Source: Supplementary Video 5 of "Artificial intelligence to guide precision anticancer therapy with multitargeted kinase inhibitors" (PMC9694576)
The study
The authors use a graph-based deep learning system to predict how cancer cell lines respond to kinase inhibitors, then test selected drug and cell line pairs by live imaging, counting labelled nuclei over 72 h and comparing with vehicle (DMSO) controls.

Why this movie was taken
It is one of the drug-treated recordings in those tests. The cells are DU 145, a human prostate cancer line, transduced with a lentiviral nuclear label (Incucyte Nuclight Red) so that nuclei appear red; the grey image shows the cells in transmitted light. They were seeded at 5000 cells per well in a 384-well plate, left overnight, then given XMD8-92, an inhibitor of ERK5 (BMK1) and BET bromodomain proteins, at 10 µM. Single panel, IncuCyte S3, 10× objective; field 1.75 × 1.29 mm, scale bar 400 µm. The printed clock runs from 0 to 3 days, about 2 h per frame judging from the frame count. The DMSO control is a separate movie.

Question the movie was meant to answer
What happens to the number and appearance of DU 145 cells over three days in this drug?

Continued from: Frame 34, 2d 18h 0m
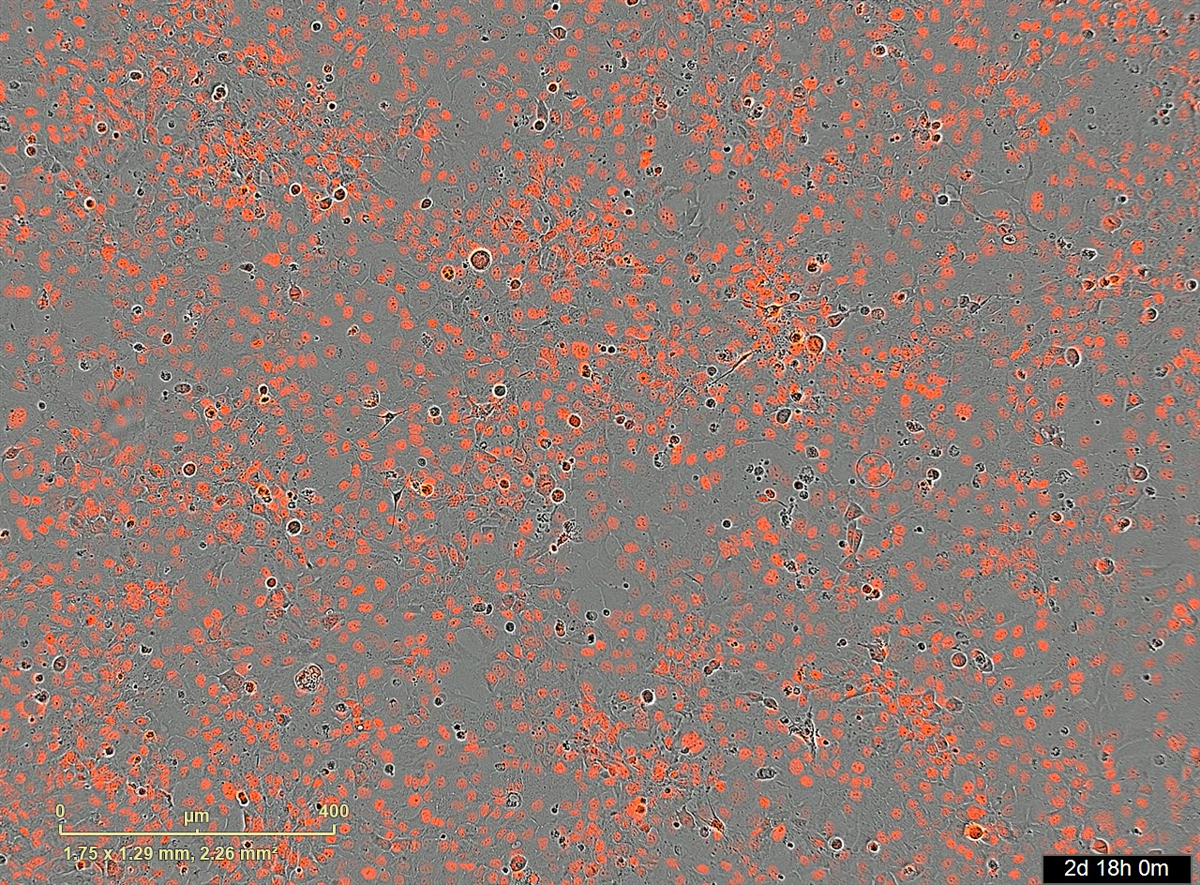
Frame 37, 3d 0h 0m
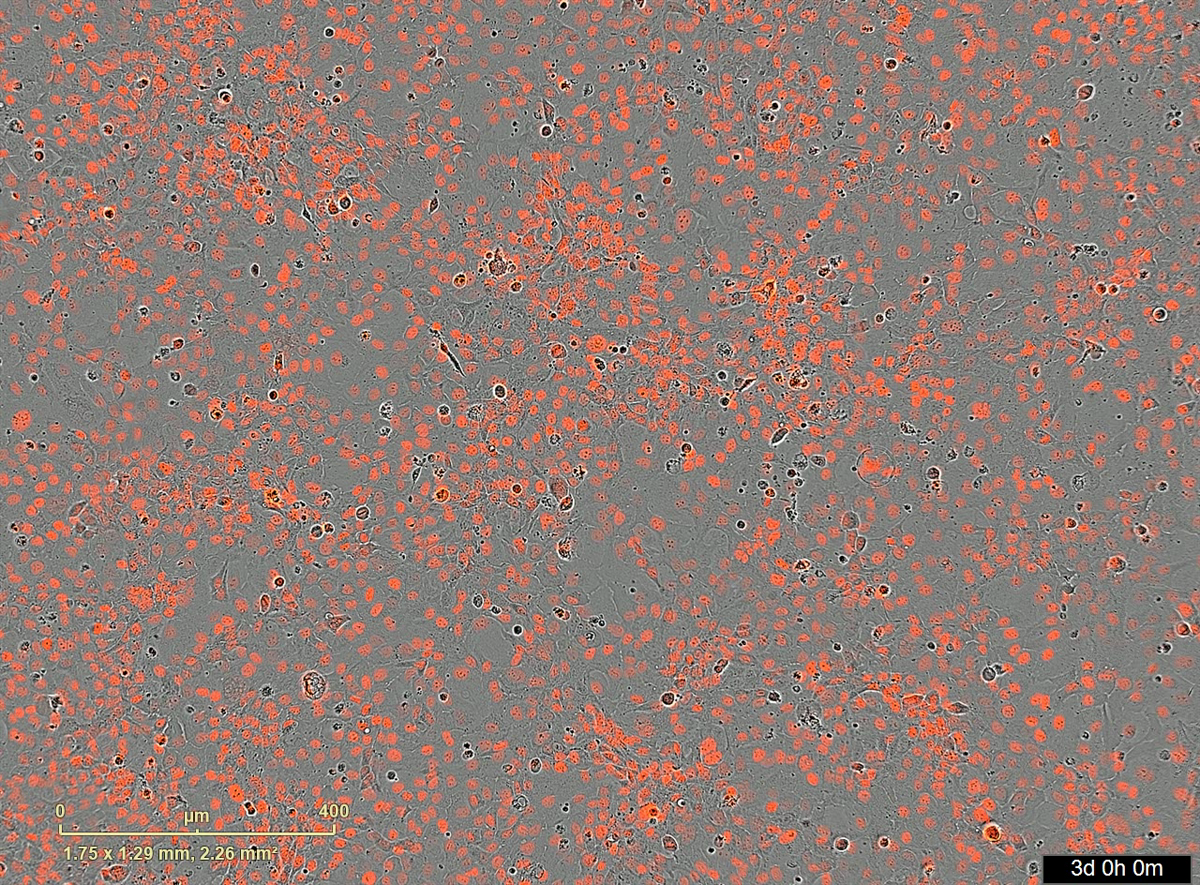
Two giant cells held in mitosis now part ways. Right of centre, the one with a chromatin bar from 62 to 66 h has flattened by 68 h, and two bright nuclei lie in its place, so it most likely divided after at least four hours in metaphase. Above and left of centre, the one rounded since about 60 h fails to return to the sheet: it stays round through 70 h, then by 72 h breaks into a lobed, granular body with small fragments around it. Ten hours rounded, then apparent blebbing, suggests death after prolonged mitotic arrest. Another broad cell above centre stays flat with one oversized nucleus and several nucleolus-like spots, consistent with surviving as a polyploid interphase cell. Left of centre, a cell pulls into a dark spindle within two hours; the movie ends before showing whether it recovers.

The DU 145 sheet remains attached, and nuclei change by no more than 1 or 2%. Over three days in XMD8-92 they roughly doubled, most of it in the first 30 h, against about 2.4- to 2.5-fold in DMSO. This fits mildly slowed net growth with focal death, not widespread killing; it does not assign the effect to ERK5 or BET inhibition.

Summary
DU 145 cells grow as an adherent layer whose size reflects division, death and the room left for spreading. ERK5 and BET proteins can support that growth, and XMD8-92 inhibits both. At 0 h the layer was incomplete, with some debris and dying cells already present. By 10 h the cells had covered most bare substrate, mainly by spreading and crawling, and nuclei had risen about 15%. They stood about 1.5-fold above the start at 20 h, 1.7-fold at 30 h, 1.8-fold at 40 h and about 2-fold by 56 h, then nearly stopped. Division was seen directly early and late: two neighbours rounded at 44 h and left four nuclei at 46 h. Patches of cells retracted and usually re-spread, so adhesion and motility survived. Death stayed focal, in swollen cells that collapsed and in some giant cells. Giant cells had several fates: one gave two unequal nuclei at 48 h, one probably divided at 68 h after at least four hours in metaphase, and one stayed round from about 60 to 70 h, then fragmented. Most flat cells kept oval nuclei with nucleolus-like spots to the end.

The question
Mostly answered for number and appearance. DU 145 nuclei roughly double over three days in XMD8-92, with most of the gain by 30 h. The DMSO well reaches about 2.4- to 2.5-fold, so net growth in drug is mildly lower. The two wells keep a similar pace from 10 to 30 h; afterwards the drug well gains less, most clearly from 30 to 40 h (about 6 to 7% against 13%). Crowding alone does not explain this well, because DMSO cells keep growing at densities where the drug well stalls, but medium age also differs. The sheet stays attached and most nuclei look like interphase nuclei, which argues against widespread killing and lasting mitotic arrest. The early retraction also occurs in DMSO. With one well each and a 5 to 10% difference in starting number, the small gap may not be a drug effect, and the movie cannot separate slower cycling from more death, or ERK5 from BET inhibition.

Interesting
Giant cells enter mitosis and are slow to leave it; two apparently divided and one died after ten hours rounded. Extra chromosomes or centrosomes could prolong the spindle checkpoint. I am moderately confident in these fates, but not in a drug cause, since giant cells were present at 0 h and occur in DMSO. Faster imaging with histone and tubulin labels, with and without drug, would test it.

By 56 and 72 h nuclei lie in crowded ridges separated by sparser areas, somewhat more clustered than at 20 h. DMSO develops crowded patches too, so this is probably how the line fills a surface, through local clonal growth or cell-cell pulling. Tracking lineages, and inhibiting myosin, would separate these.

Some cells contain large clear compartments with crescent or bar-shaped nuclei pressed to one side; similar ones appear in DMSO. These could be entosis, in which one cell engulfs another, or swollen vacuoles. Confidence is low; two-colour co-culture, membrane and LAMP1 labels, and ROCK inhibition would test it.

